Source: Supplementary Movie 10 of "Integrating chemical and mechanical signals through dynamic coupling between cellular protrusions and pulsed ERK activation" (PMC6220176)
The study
The authors image biosensors in living cultured cell lines, mostly cancer lines, to examine how Ras, PI3K, the cytoskeleton and adhesion at the cell edge relate to activity of the kinase ERK. They perturb individual parts of this network with drugs, mutants or induced recruitment of activators.

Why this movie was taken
It is one of the drug perturbations. Five SKOV3 cells (human ovarian cancer) are filmed before and after adding 1 µM ZSTK474, a PI3K inhibitor; the label "+ZSTK" marks its presence. Each column is one cell, in greyscale. Top row: PH-AKT-GFP by TIRF, which shows only the cell surface close to the coverslip; PH-AKT binds PIP3, the lipid made by PI3K, so it reports PI3K activity at the membrane. Bottom row: ERKKTR-RFP in the same cells by epifluorescence; this reporter moves out of the nucleus when ERK is active and into it when ERK is inactive. One frame every 180 s, 30 frames, printed clock (h:min:s) 00:00:00 to 01:27:00. Scale bar 15 µm.

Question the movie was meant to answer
Does inhibiting PI3K change the basal cell area, the protrusions or the location of the ERK reporter, and if so, how and when?

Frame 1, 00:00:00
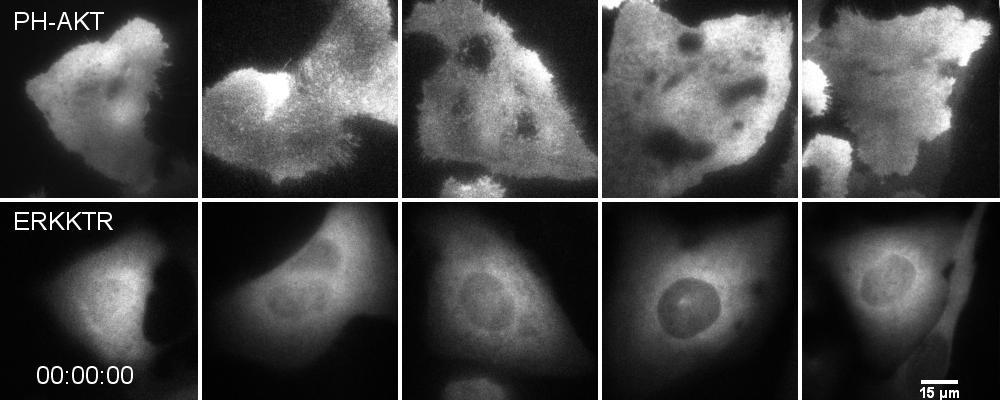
These SKOV3 cells carry a signalling loop that couples their membrane to their shape. PI3K, driven by growth factor receptors and Ras, makes PIP3 in the plasma membrane. In other migrating cells, PIP3 helps activate Rac, whose branched actin pushes out lamellipodia, while Ras also drives Raf, MEK and ERK. SKOV3 is known to carry a PIK3CA mutation (PMC4914348), so its basal PIP3 is probably high. The inhibitor will test whether this lipid sustains spreading, protrusion and ERK activity.

No drug is present yet, and the cells are well spread, adhering over broad basal areas with ruffled or finely spiked margins. PIP3 is probably uneven: PH-AKT is concentrated in the fifth cell's broad lobes, in a wedge at the second cell's inner margin and along stretches of edge in the third and fourth, which suggests local protrusive activity, though a single frame cannot show motion. Dark gaps inside footprints are probably places where the membrane arches off the coverslip.

ERK activity differs between cells. The fourth cell largely excludes ERKKTR from its nucleus, indicating active ERK; the second, third and fifth exclude it more weakly, and the first has nearly equal nuclear and cytoplasmic signal, suggesting lower activity. The second cell has at least two reporter-poor nuclei inside one continuous outline, so it is multinucleate or really touching cells. Each cell must therefore serve as its own baseline.

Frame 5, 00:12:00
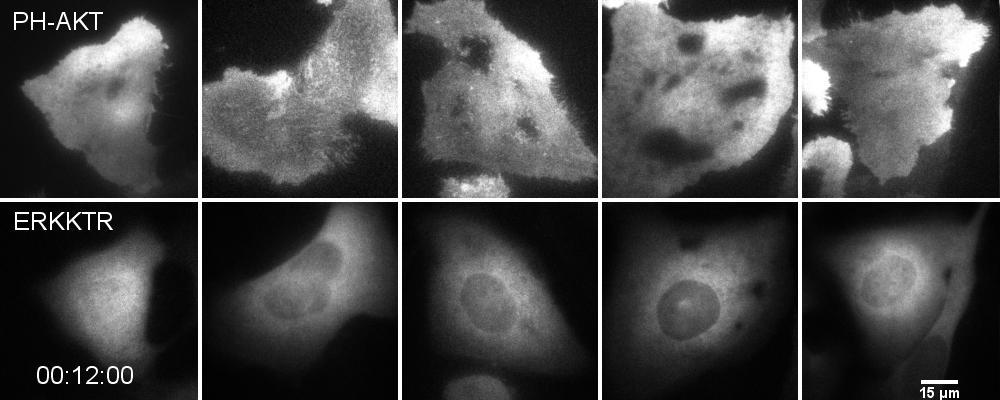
The cells are still untreated, and they hold their spread shape and overall PIP3 level while turning over local PIP3 domains. In the second cell, the intense PH-AKT patch at the inner margin shrinks steadily to about a quarter of its area within 9 minutes, yet the surrounding footprint stays attached. PI3K input there probably weakens while the lipid phosphatases PTEN and SHIP keep removing PIP3. A membrane fold flattening out, or two cells ceasing to overlap, could also dim it, since TIRF signal depends on how much membrane lies near the glass.

Elsewhere, edges remodel modestly: the fifth cell's lower end narrows and pushes out by roughly 2 µm while its PIP3-rich lobes persist. The ERK reporter stays essentially where it was in most cells, with clear nuclear exclusion in the fourth and little in the first. The fifth cell's nucleus stands out slightly less than at the start, possibly an early ERK decline or a small focus change. Losing one PIP3 patch does not visibly alter whole-cell ERK output in the second cell. Local PIP3 loss therefore happens without inhibitor; a drug effect should be a broader drop shared across cells.

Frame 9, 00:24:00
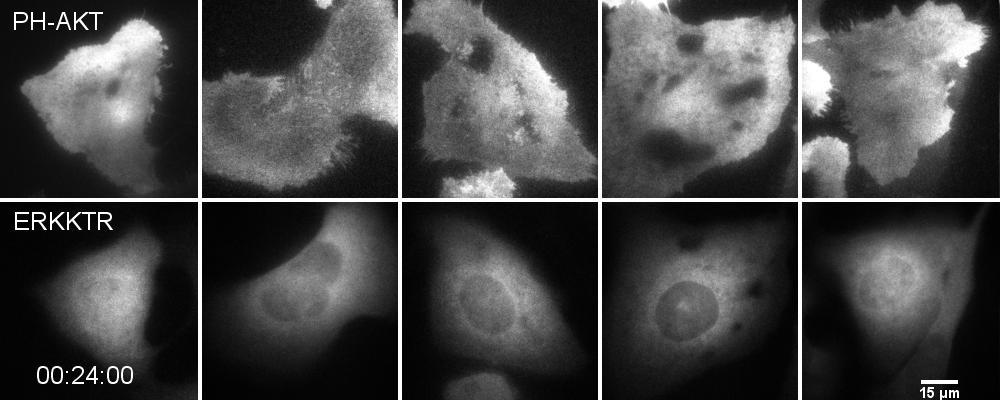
The cells are still untreated and remain spread, trading membrane contact from one site to another without any shared loss of PIP3. The second cell redistributes its edge: what was left of its bright PH-AKT patch at 12 minutes now fades out completely. That margin draws in slightly while the cell's far lower margin spreads outward by 2 to 4 µm, and thin fibres stand out at another edge, probably retraction fibres or filopodia. Protrusion probably continues where actin assembly outpaces retraction, although the advancing margin shows no strong PIP3 enrichment.

The third cell partly fills gaps in its footprint with PH-AKT-rich membrane, probably as its ventral surface settles back onto the glass. Local PIP3 production could add to this, but closer contact alone would also raise the TIRF signal.

ERKKTR location barely changes in most cells: the fourth still clearly excludes it from the nucleus and the first does not. In the fifth, nuclear exclusion has become faint without any drug, so ERK there may already be declining, unless a slight focus drift softens the boundary. Apart from that cell, these local rearrangements leave ERK activity near baseline.

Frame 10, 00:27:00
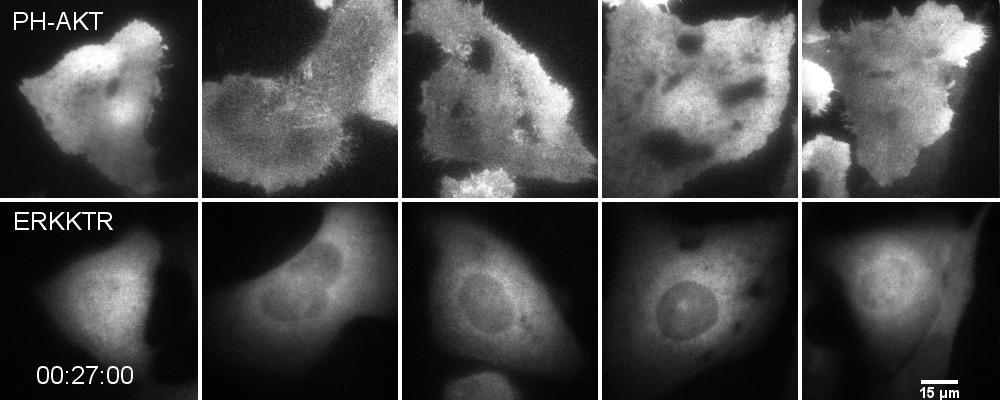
The third cell is now building a PIP3-rich protrusion. Over these 3 minutes its outer margin bulges out by roughly 2 µm into a rounded lobe, extending an advance of 1 to 2 µm in the interval before, while the edge just below holds its place. PH-AKT forms a broad bright zone behind the advancing rim, as expected if local PI3K activity is helping Rac-driven actin assembly push the membrane. Closer contact with the glass could add to the signal, but the outline itself moves. This links PIP3 to advance better than the second cell's weakly enriched margin did, though these intervals cannot show which comes first.

The fifth cell keeps its outer lobes bright, so PIP3 remains polarised toward selected edges. The drug label is still absent, making this baseline behaviour. The third cell's ERKKTR shows no clear shift, and the fourth still excludes it from the nucleus, whereas the fifth excludes it only faintly. A single new lobe may be too small or too recent to alter whole-cell ERK output.

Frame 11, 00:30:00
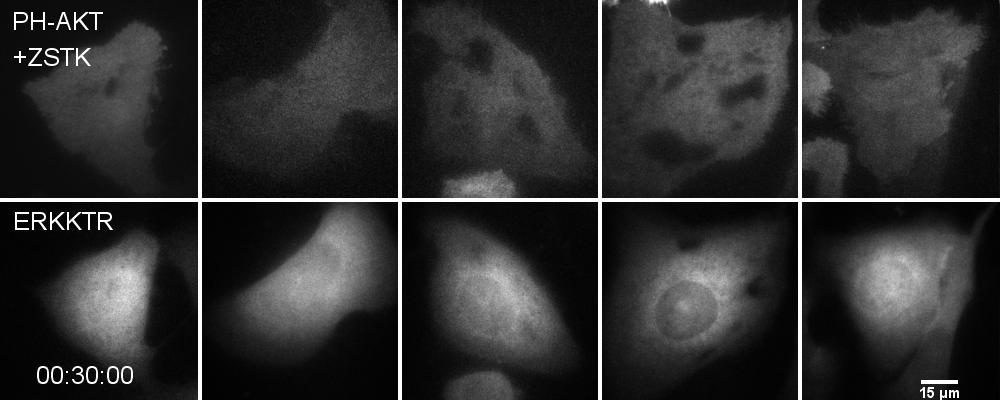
PI3K inhibition strips PIP3 from the basal membrane within, at most, this 3-minute interval. All five cells and their neighbours lose PH-AKT signal together, roughly half to two thirds of it, the shared drop that the untreated cells never showed. Once ZSTK474 blocks synthesis, lipid phosphatases probably remove the remaining PIP3 and PH-AKT returns to the cytosol, leaving a dim, nearly even signal.

The most PIP3-dependent edges collapse in the same interval. The third cell's new lobe loses its enrichment and its outline falls back by about 3 µm or more, and the second cell's broad lower lobe loses its sharp, fringed margin and draws in by several micrometres. The fifth cell's lower tip also pulls back, while the first and fourth keep nearly all their footprint, so wholesale detachment cannot explain the dimming. Thin edges dim most as the probe leaves the membrane, which may exaggerate the retreat, but the third cell's bulge is gone in outline.

ERKKTR already evens out between nuclei and cytoplasm in the second cell, and partly in the third and fifth, suggesting falling ERK activity; the fourth still excludes it. Its signal also grows brighter over cell centres while the total in each field hardly changes, so cell bodies are probably starting to thicken.

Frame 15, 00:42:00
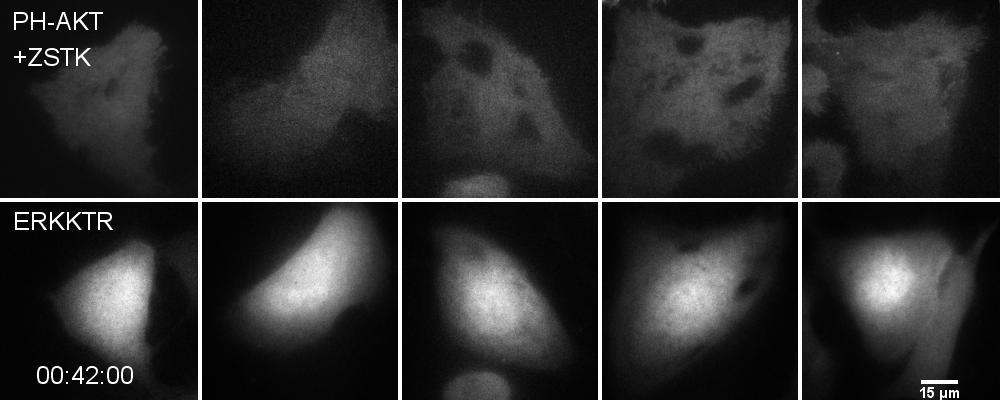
ERK activity is now falling in the fourth cell too, after PIP3 loss. Its nucleus clearly excluded ERKKTR at 30 minutes, excludes it only faintly at 33, and is indistinguishable from the cytoplasm by 36. As ERK phosphorylation of the reporter declines, phosphatases probably let it re-enter the nucleus. By 42 minutes the third, fourth and fifth cells are brightest over their nuclear regions. Cell thickening could exaggerate this, but it would not by itself erase the fourth cell's sharp nuclear outline. PI3K may sustain ERK through Ras or adhesion feedback, a loop described among Ras, PI3K, the cytoskeleton and FAK (PMC11988430); the movie cannot separate these routes.

Basal area keeps shrinking, and in most cells lags the reporter. Footprints are now roughly 7 to 25 percent below their untreated size, the second cell's most. The first cell's pointed end retreats by 4 to 7 µm and the fifth cell's lower tip by about 5, while the fourth cell's smooth lower rim becomes fringed with spikes, probably retraction fibres left on adhesions as the membrane withdraws. The reporter-filled cell bodies draw in as well. PH-AKT stays low without recovered edge enrichment, consistent with sustained PI3K inhibition. Much of the footprint remains attached.

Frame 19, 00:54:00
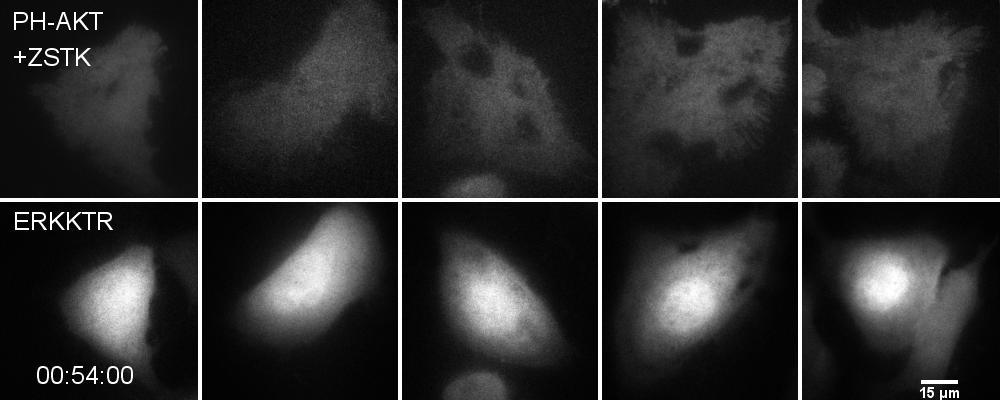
ERK activity now looks low, and the reporter accumulates in nuclei rather than merely evening out. In the fourth cell, ERKKTR already forms a distinct bright oval over the nucleus by about 45 minutes and sharpens it through 54, a reversal of its untreated exclusion. The fifth cell's nucleus also stands out more sharply as its surrounding cytoplasm dims. Nuclear import of dephosphorylated reporter probably outweighs export; thickening alone would not readily produce such a defined nuclear boundary. The third cell shifts little further, and the first, which began nearly even, changes little. The build-up is therefore slowing toward a plateau.

Adhesive edges withdraw slowly and unevenly. The fourth cell's lower margin retreats between lengthening spikes, probably retraction fibres held by remaining adhesions, and the fifth cell's lower tip rounds up and draws back by 2 to 3 µm as its upper edge frays. The fifth cell's neighbour shortens its tapered process as a gap opens between them. PH-AKT shows no renewed edge enrichment, so PI3K probably remains blocked. Yet one of the fourth cell's ventral gaps partly closes, so membrane can still move without visible PIP3 enrichment.

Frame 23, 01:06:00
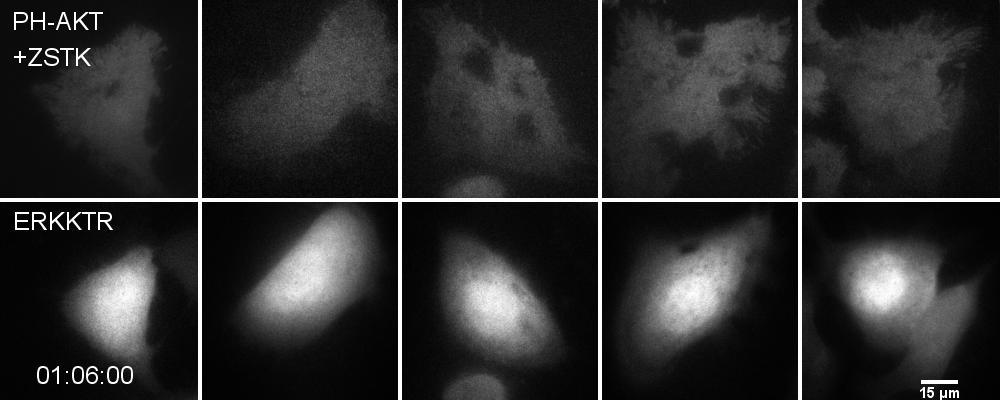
ERK activity remains low in the fifth cell, where ERKKTR stays concentrated in the nucleus, but nuclear build-up is no longer progressing. The fourth cell's bright nuclear oval persists to about 63 minutes, then its boundary softens by 66 as the cell narrows, although the nuclear region stays about a third brighter than its surroundings. Cytoplasm piling up around the nucleus could blur the boundary, or ERK may be recovering slightly; nuclear exclusion has not returned. The first three cells show no definite new shift.

PH-AKT flares once, at 60 minutes, in the fifth cell beside a gap in its outer edge, and is gone in the next frame. That could be a brief escape of PIP3 synthesis or a membrane fold touching the glass; it brings no protrusion.

Contact with the glass keeps eroding piecemeal. The fourth cell's lower margin becomes more deeply notched as membrane withdraws between spikes, and the third cell's outer edge grows more ragged. The fifth cell's neighbour pulls back its remaining process, widening the gap between them. With PIP3 still without sustained edge enrichment, Rac-driven actin assembly probably cannot replace lost edge, while contractility and adhesion turnover continue. The surviving footprints suggest that much adhesion persists.

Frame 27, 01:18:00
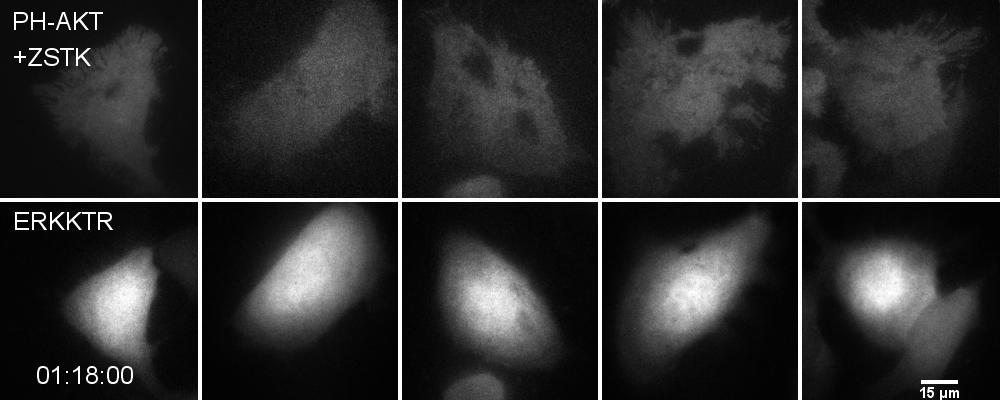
Loss of adhesive edge continues between surviving attachments, while PIP3 stays low and ERK shows no clear recovery. The first cell's upper margin, only shallowly notched at 66 minutes, is cut by 78 into short spikes separated by dark clefts, so the membrane is probably withdrawing between surviving adhesions. In the fourth cell, a ventral gap enlarges and opens to the outside, leaving a ragged, finger-like remnant below it. The fifth cell's outer edge also pulls in between long spikes. Contractility probably exploits weak spots that Rac-driven actin no longer refills, although the movie measures neither. The second cell, which gave up its broad lobe early, changes little now, so the response remains uneven in time as well as place.

ERKKTR stays nuclear or evenly spread, without renewed exclusion. The fifth cell's nucleus remains bright through 75 minutes and looks less sharply bounded at 78. That could mean slight reporter export, or thicker cytoplasm around the nucleus as the cell contracts; one frame cannot decide. Edge loss thus continues without a matching further shift in the reporter.

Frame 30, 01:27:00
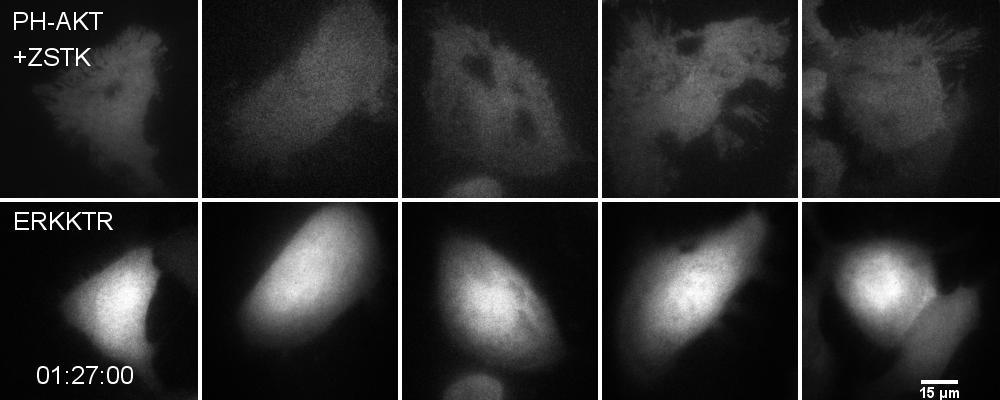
The cells have settled into a low-PIP3 state, with only slow edge remodelling over these last 9 minutes. PH-AKT stays dim and nearly even, without restored edge enrichment, so PI3K probably remains blocked almost an hour after its signal collapsed. The fourth cell's finger-like remnant thins and fades as its membrane probably lets go of the glass, while most other footprints change little. The third cell keeps its ventral gaps, and the first and fifth keep spiked margins.

ERK activity shows no visible recovery: no nucleus again excludes ERKKTR. The fifth cell's reporter remains concentrated centrally, but its nuclear boundary is still soft, leaving slight export and thicker cytoplasm unresolved.

Overall, PIP3 fell at once, and both reporter relocation and retreat of the most active edges began in that same 3-minute interval. Reporter relocation was then largely complete within 15 to 20 minutes, while edge loss went on slowly and unevenly to leave footprints roughly 10 to 30 percent smaller. ERK therefore does not need to wait for wholesale loss of basal area, but early loss of protrusions or adhesions could still drive it. Without a vehicle control in this movie, some slow retraction may be unrelated to the drug.

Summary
In these SKOV3 cells, PI3K maintains membrane PIP3, which in other cells supports Rac-driven protrusion, while Ras and MEK drive ERK. Before drug (00:00 to 00:27), the cells stay spread while remodelling locally. The second cell's PIP3-rich patch shrinks to about a quarter by 00:09 and is gone by 00:24, its far margin spreads, and the third cell pushes out a PIP3-rich lobe by 00:27. Nuclear exclusion of ERKKTR is roughly stable, except in the fifth cell, where it fades before the drug.

By 00:30, when the ZSTK label appears, PH-AKT falls by about half to two thirds in all five cells and, apart from a one-frame flare in the fifth at 01:00, never visibly recovers. Phosphatases probably clear PIP3 once synthesis stops. In the same interval the third cell's lobe and the second cell's broad lower lobe draw in. ERKKTR evens out in the second cell by 00:30 to 00:33 and in the fourth by 00:36, and is nuclear in the fourth and fifth by about 00:45, with softer outlines late on. Other edges withdraw more slowly: margins fray from about 00:36 to 00:42, clefts deepen by 01:18, and a remnant of the fourth cell fades by 01:27. Most of each footprint survives.

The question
Yes for the reporter and protrusions, with limits on area. PI3K inhibition is followed by ERKKTR losing its nuclear exclusion within minutes, clearest in the fourth cell (compare 00:24 with 00:42) and visible in the second and third. The fifth had begun to drift earlier, though it shifts much faster after drug, and the first began nearly even, so it says little. PIP3-rich lobes are lost by 00:30 and no sustained protrusion follows. By 01:27 the basal area within the fields is roughly 10 to 30 percent smaller: early in the second cell, slowly in the fourth, least in the fifth. In the first, third, fourth and fifth cells the reporter reaches half its change before the area does; in the second they change together, so early edge or adhesion loss could contribute to the ERK fall. This movie has no vehicle control, and footprint edges dim as PH-AKT leaves the membrane, but the reporter-filled cell bodies draw in too. In the study's other movies, an untreated SKOV3 cell kept spreading and excluding the reporter for 2 hours (Supplementary Movie 9). A cell given a MEK inhibitor weakened its nuclear exclusion yet kept PIP3-rich edges (Supplementary Movie 11). Low ERK alone therefore probably does not explain the edge loss here, though each comparison is a single cell.

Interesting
1. ERKKTR becomes brighter over all five cell centres after drug while the total in each field stays within about 5 percent, or rises by up to about 13 percent in the second. Peripheral cytoplasm probably retreats and the cell centre thickens. The redistribution is clear, and a change of exposure alone would not produce it, but thickness was not measured. Thickening also exaggerates nuclear brightness. Confocal stacks with an inert volume marker and a vehicle control would test this.

2. Margins withdraw between persistent spikes, most strikingly in the fourth and fifth cells. Some adhesions may outlast PIP3 and hold retraction fibres while the membrane between them lets go. I am fairly confident of the geometry, but not of the adhesions. Paxillin imaging during drug, with or without a ROCK or myosin inhibitor, would test this.

3. The second cell, which has several nuclei or is really touching cells, both evens out its reporter and loses its lobe sooner than the fourth. Rapid collapse of PIP3-supported edge may speed the ERK fall, or the fourth may simply start with higher ERK activity. Confidence is low with five cells and 3-minute sampling. Faster imaging of many cells, with a MEK inhibitor to measure reporter kinetics, would separate these.

